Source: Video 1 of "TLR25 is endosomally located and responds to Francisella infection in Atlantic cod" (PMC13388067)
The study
Atlantic cod lack several Toll-like receptors (TLRs) that in mammals detect bacterial components at the cell surface. The authors express GFP-tagged cod TLRs in a cod cell line and in primary cod cells, and use high-resolution fluorescence microscopy to ask where each receptor is located and whether it reacts to bacteria.

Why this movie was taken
It is part of the basic description of receptor location. Cells of the Atlantic cod larval (ACL) line were transiently transfected with TLR14-GFP and imaged live on a Zeiss LSM880 Fast AiryScan microscope. No infection or other treatment is mentioned for this movie. It is a single greyscale panel; brightness reports TLR14-GFP, and no second marker is shown. The box marks the region enlarged in a figure of the paper. One image every 10 s, 20 frames, printed clock 0 to 190 s. Scale bar 10 µm.

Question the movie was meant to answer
Where in a living cell is TLR14-GFP found, and does its distribution change over time?

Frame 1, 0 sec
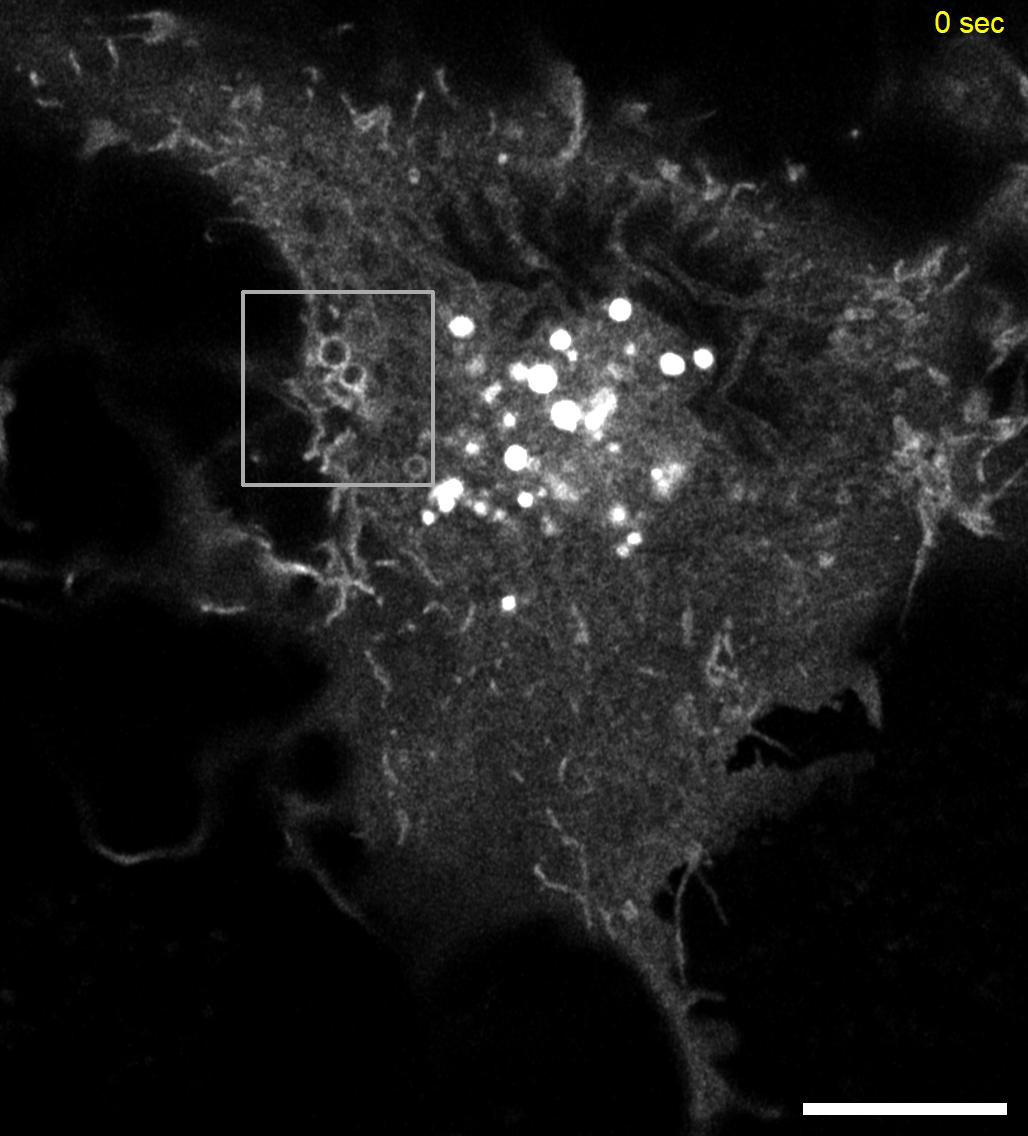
The subject is a living cod larval cell making TLR14, a receptor of the fish innate immune system, fused to GFP. TLRs are single-pass membrane proteins: a leucine-rich-repeat domain samples the outside or an endosome lumen, and a cytosolic TIR domain recruits signalling adaptors. They are made in the ER, and surface types pass through the Golgi to the plasma membrane, from which endocytosis can return them to endosomes and lysosomes. With no bacteria mentioned, the movie probes this baseline traffic.

At the start, TLR14-GFP occupies both surface and internal membranes. It outlines the cell margin, thin protrusions and ruffle-like folds, where doubled membrane probably strengthens the signal; the fainter veil across the flat cell body could be plasma membrane seen face-on, possibly with some ER. Inside the boxed margin, the receptor rims dark-centred vesicles of roughly 1–1.5 µm beside folded membrane. Their size and position suggest macropinosomes, large fluid-filled endosomes formed when ruffles close, though one frame cannot show their origin.

The strongest signal fills round bodies clustered in the central cell. These are probably late endosomes or lysosomes accumulating receptor, but overexpressed protein aggregates could look similar, and no organelle marker distinguishes them.

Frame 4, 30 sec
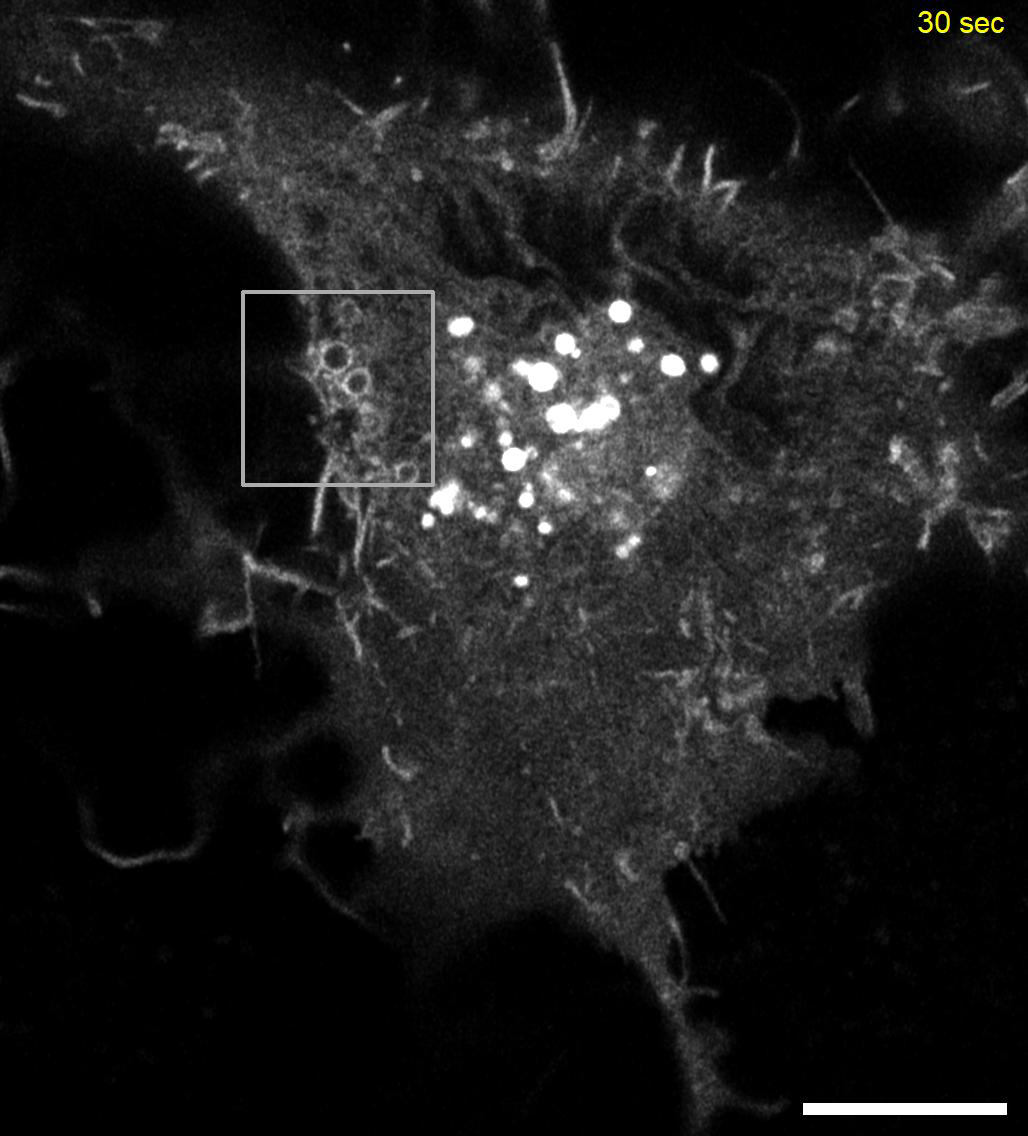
The cell keeps reshaping its surface within seconds while its TLR14-bearing internal compartments change much more slowly. Straight spikes several micrometres long appear beside the boxed margin by 30 s, probably actin-driven filopodia carrying receptor in their membrane, though some may have swung into the focal plane. On the opposite flank the cell-free notch has already begun to close, losing about 4 µm² as receptor-bearing membrane spreads across it.

In the box, the largest rimmed vesicle persists with an unchanged rim diameter of about 1.4 µm, and its neighbour is sharp again after blurring at 20 s, as expected for enclosed compartments rather than passing folds. A smaller ring beside them is clear at 10 s and fades again. The dark pocket below was there from the start; the fold beneath it retracts, so no ruffle is seen closing into a vesicle here.

Most filled bodies barely move. One outlying body stays put until 20 s, then moves 1.1 µm toward the central cluster within one 10 s interval, as expected for an endosome or lysosome hauled along microtubules by dynein; a transported aggregate remains possible. Two central bodies come into contact by 10 s and stay together, which could mean docking or simple contact.

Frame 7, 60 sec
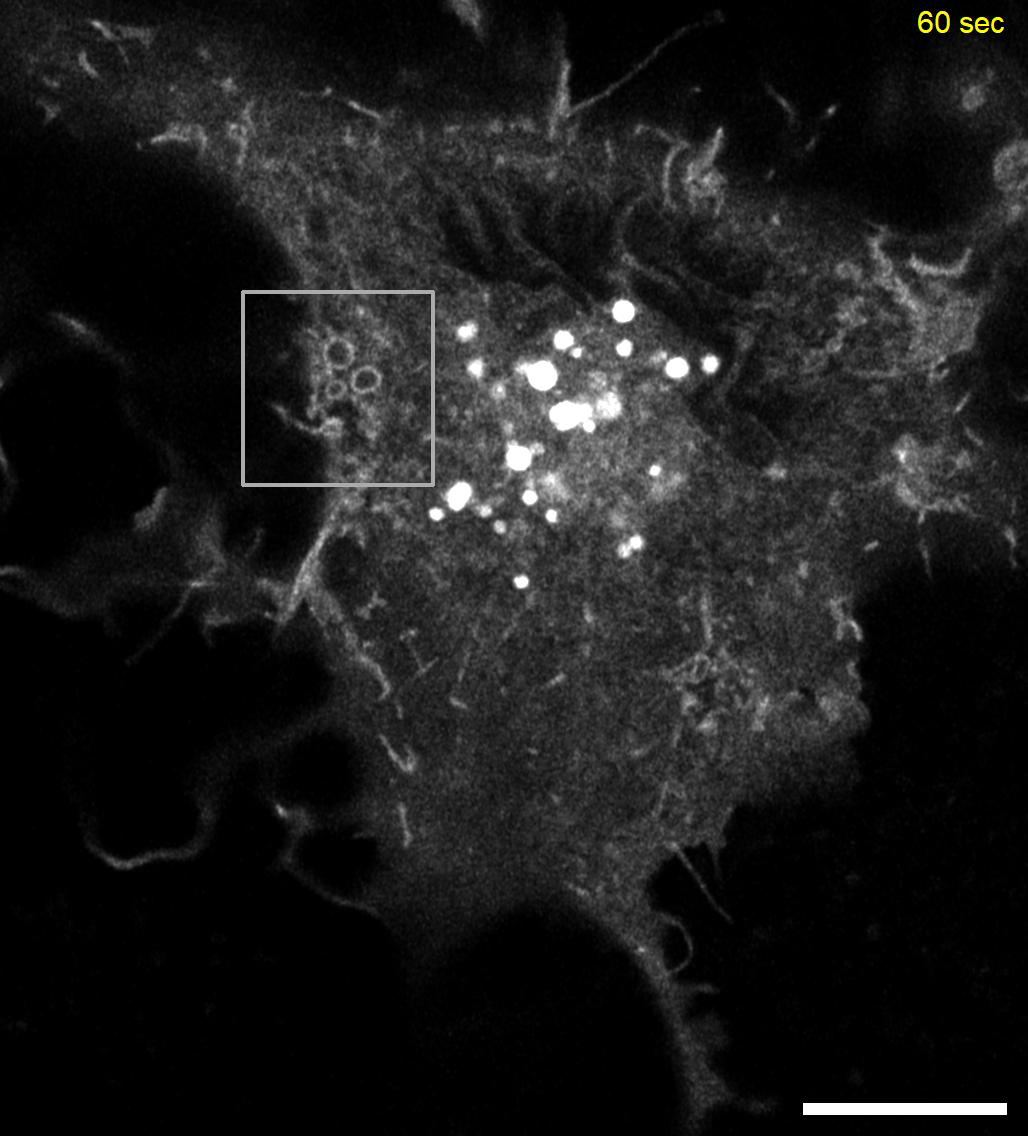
The cell is extending its TLR14-bearing surface while the vesicles at the boxed margin keep their form. On the opposite flank, closure of the notch speeds up: receptor-bearing membrane covers about 9 µm² between 30 and 60 s, leaving only a small gap, probably as actin polymerization advances a lamellipodium or ruffle from both sides. A new fold about 3 µm long also projects from the boxed edge.

In the box, the small ring first clear at 10 s returns at 40 s and is distinct by 60 s, about 1 µm across. It sits in nearly the same place each time, so it is more likely a lasting compartment drifting through the focal plane than a newly formed macropinosome.

A thread almost 9 µm long near the upper edge appears within 10 s, too fast for typical filopodial growth. A fainter thread rose from the same base at 50 s, so it probably pivoted into focus.

The central bodies that were touching separate at 40 s and meet again by 50 s, so their first contact was not fusion. Most filled bodies remain in place, with no obvious redistribution of TLR14.

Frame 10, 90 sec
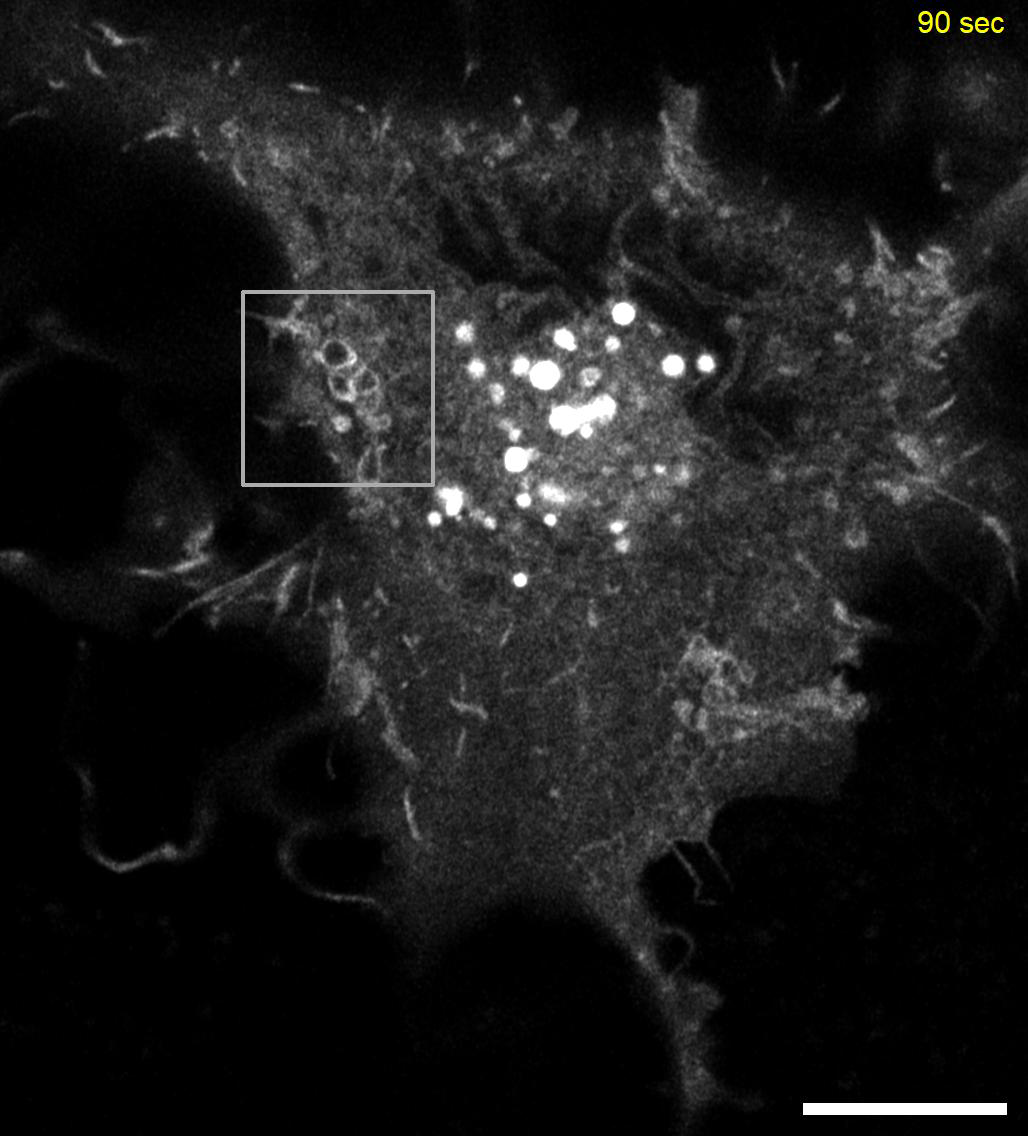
The receptor-lined vesicles at the boxed margin have gathered into a touching group. The smallest ring is indistinct at 70 s, then by 80 s an angular compartment occupies nearly its position beside the two persistent vesicles; by 90 s all three press together with TLR14-bearing walls still between them. That fits endosomes tethering, a step that can precede fusion, but no walls have disappeared, so crowding explains it equally well. A bright TLR14-rich lobe also appears against the rim of the largest vesicle, faint at 70 s and nearly 1 µm across by 80 s. It could be a docked carrier, a bud forming on the vesicle, or a membrane fold. A small bright body and an elongated loop become visible below the group.

In the central cell, the brightest bodies form a row with a further neighbour by 70 s and stay joined; their saturated signal hides whether membranes merged. A small receptor-rimmed vesicle becomes clear among them from 80 s, and another remains beside a filled body where it has been since the start, so rimmed compartments are not confined to the margin.

Below the box, folded membrane opens into a fan of spikes, probably actin bundles. The long upper thread is gone by 70 s, consistent with passing through focus.

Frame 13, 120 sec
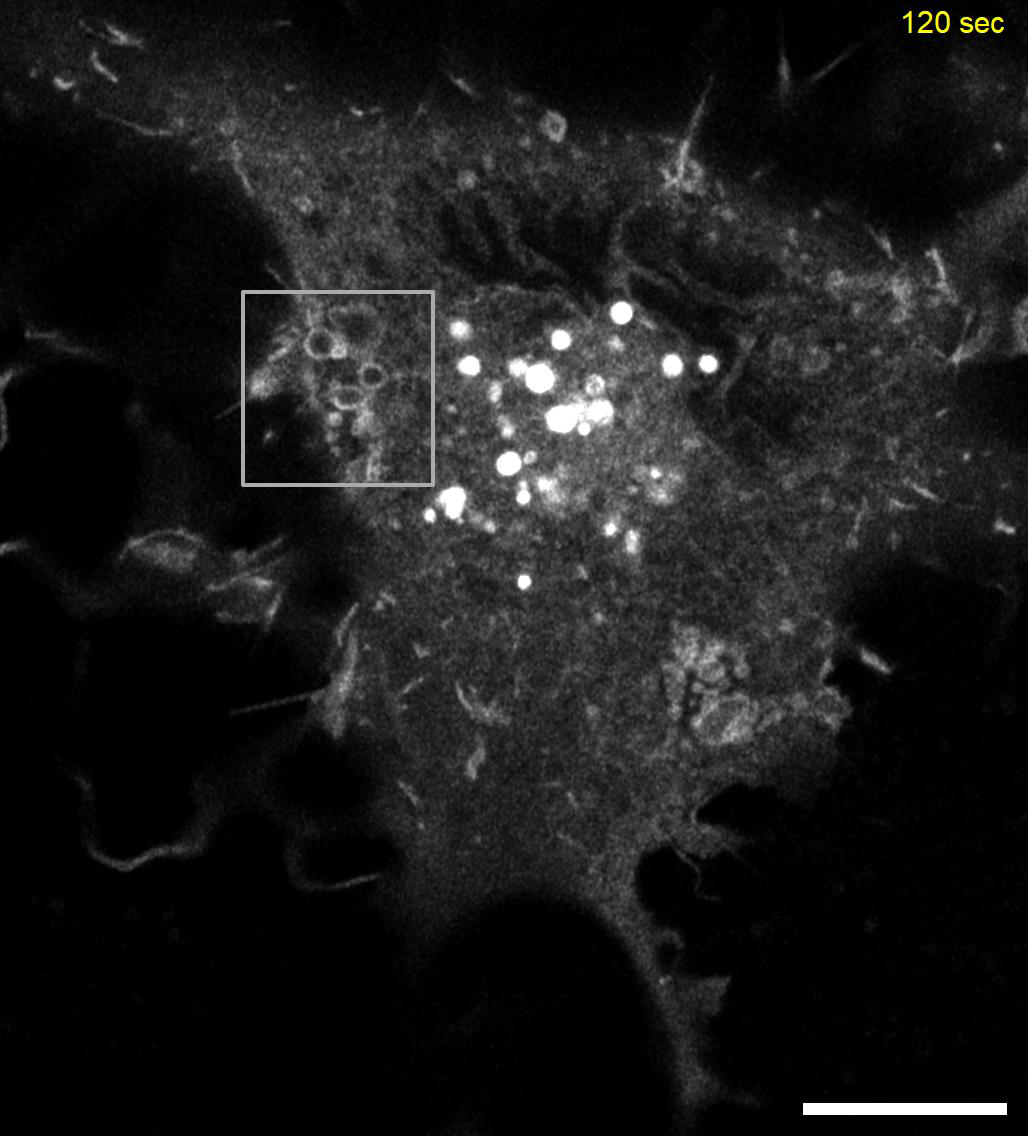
The cell appears to be turning one patch of surface ruffles into rounded, TLR14-lined compartments while its other ruffles withdraw. Near the opposite lower flank, folded membrane progressively organises into a cluster of small rings beside an oval compartment almost 3 µm long, and the area of bright folds there rises from about 11 to 15 µm². A receptor-bearing wall crosses the oval at 110 s, so it may be adjoining compartments or a fold seen edge-on. The sequence supports macropinocytosis more strongly than the boxed margin did, though closed vesicles and folds still open to the outside would look alike in one optical section. Higher on the opposite flank, bright folded membrane falls by about half between 90 and 120 s.

In the box, the crowded trio loosens by 100 s: the largest vesicle pulls away with its bright lobe still attached, while the other two stay close and the angular one flattens into an oval. The earlier contact did not lead to fusion here. A fainter, larger ring becomes visible nearby.

The central row stays joined until 110 s; at 120 s its middle dims while a bright bridge remains, so separation is incomplete.

At the upper edge, a broad ruffle narrows into a spike within 10 s, probably by folding or partial retraction.

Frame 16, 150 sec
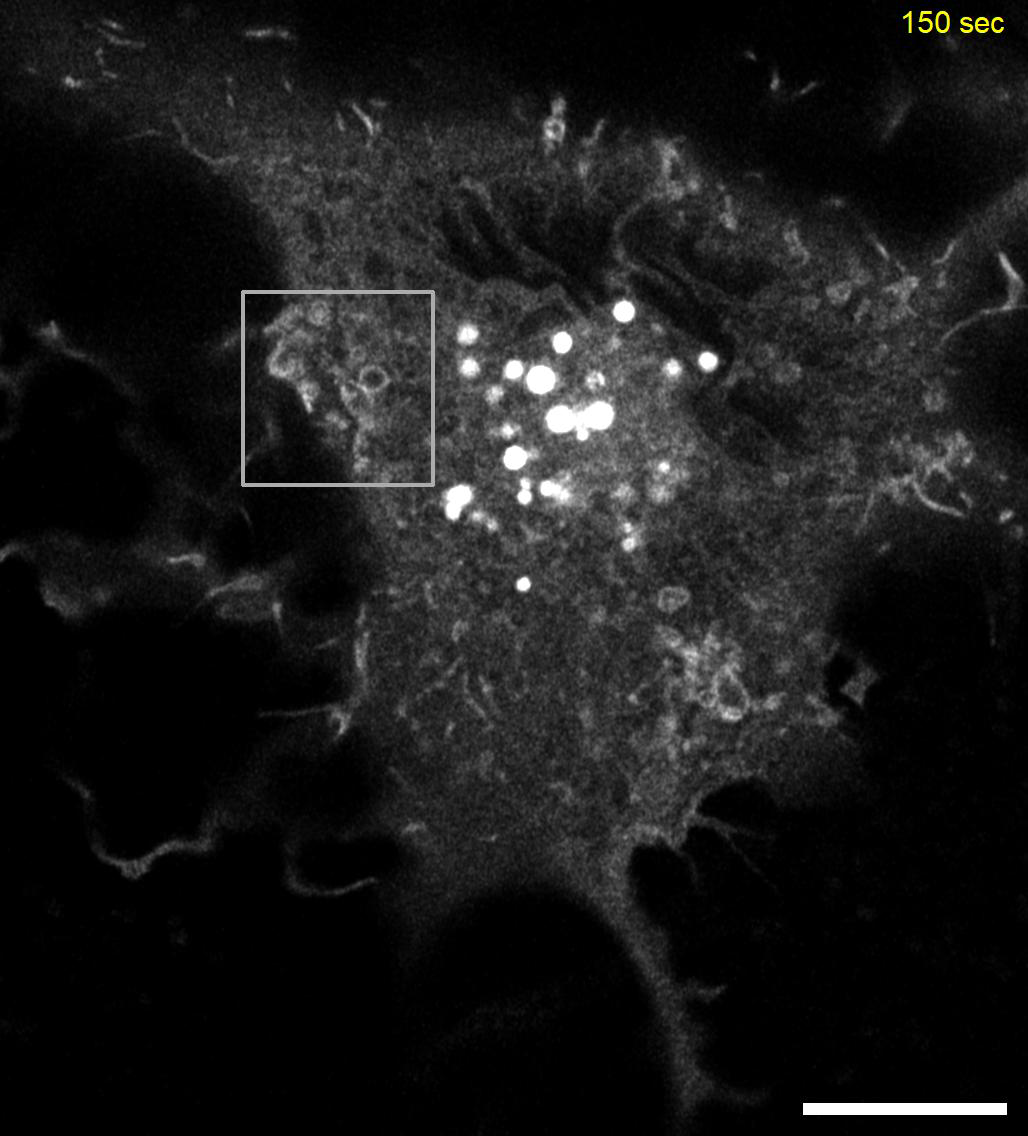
The cell reaches its least ruffled state, then begins folding again. Bright folded membrane on the opposite flank is at its lowest at 130 s, and new branching folds rise there by 150 s. In other cells too, some ruffles recede into the surface while neighbours go on to form macropinosomes [PMC8355319]. On the lower flank the ring cluster loosens, and the large oval gives way to a ring about 2.4 by 1.6 µm. Macropinosomes shrink as they lose fluid, but over minutes in macrophages [PMC9203271]; tilting, leaving the focal plane or a partly different compartment would look the same. A separate TLR14-rimmed vesicle appears inward of the cluster at 130 s and stays nearby, so inward travel is not shown.

In the box, the largest ring keeps its 1.4 µm diameter to 130 s, then is missing at 140 s. A smaller ring over 1 µm away sits where a bright body already lay at 130 s, so it is probably not the same vesicle. Loss from focus or opening to the surface are possible; fusion is not visible. The other persistent vesicle blurs, then returns.

Among the filled bodies, a small outer one fades from view by 140 s without moving onto its neighbour, probably by leaving the focal plane.

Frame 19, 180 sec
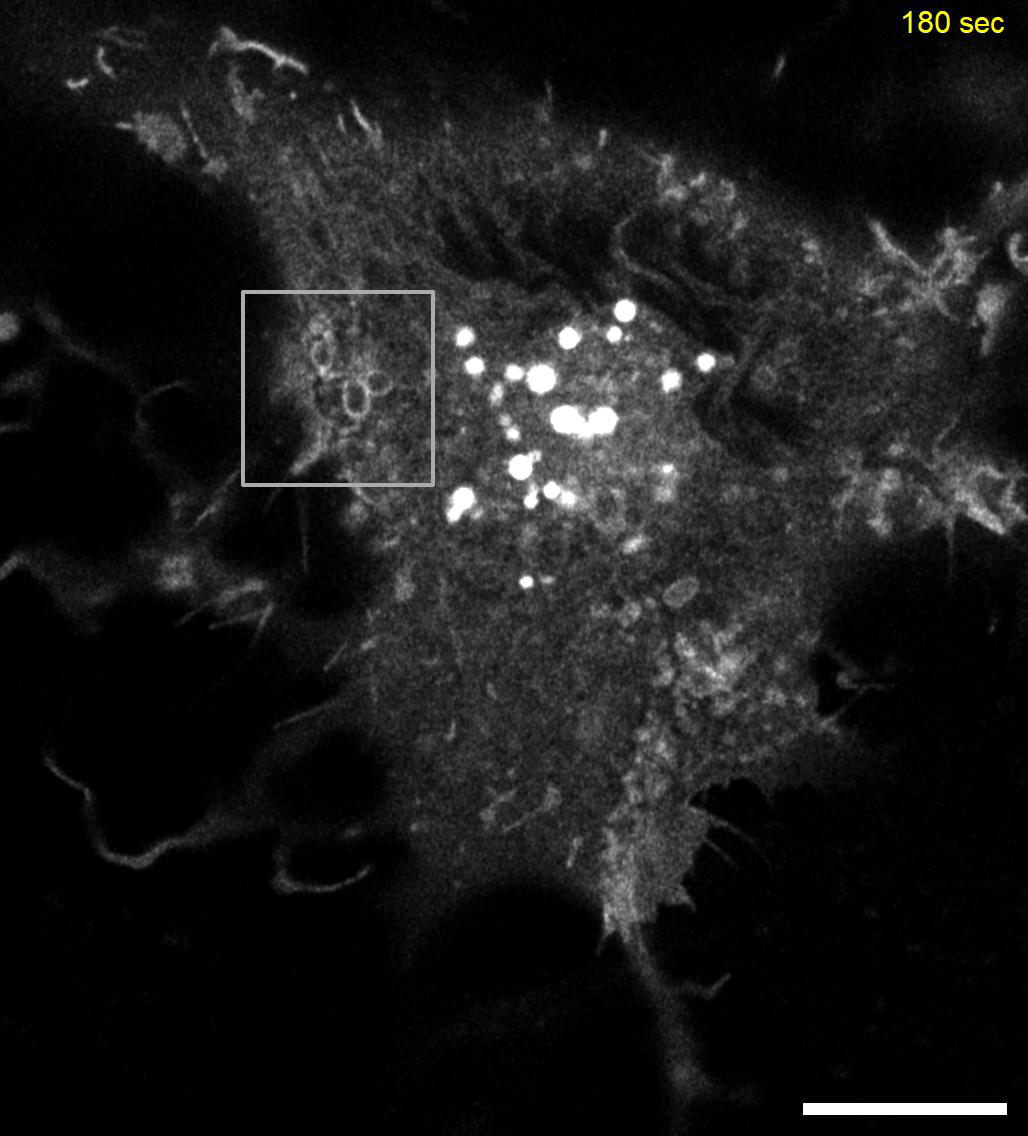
The cell pushes out new TLR14-bearing surface on several sides while the internal pool keeps its overall arrangement. Beside the lower process, small folds gather at the notch by 160 s, then a bright, tooth-edged sheet advances 3–4 µm by 180 s, as expected for Arp2/3-driven ruffling. The opposite flank's branching folds broaden into a sheet with fine spikes, doubling the bright folded membrane there since 150 s. Doubled membrane could explain the brightness without extra receptor delivery.

At the boxed margin, the surface folds withdraw and two touching rimmed vesicles stand out. The smaller is the long-lived one present since 0 s. The larger lies where the angular compartment has sat beside it, and is probably the same compartment, round at 170 s and elongated at 180 s. They are therefore poor evidence for newly closed macropinosomes. On the lower flank, the large oval disappears into a dense cluster of small rings, so it cannot be followed further. The vesicle inward of it persists, elongates and looks less hollow, through tilting, focus or receptor reaching its lumen.

The two brightest bodies separate clearly at 160 s, then rejoin by 170 s, with a smaller body lying between them, again suggesting reversible contact rather than completed fusion.

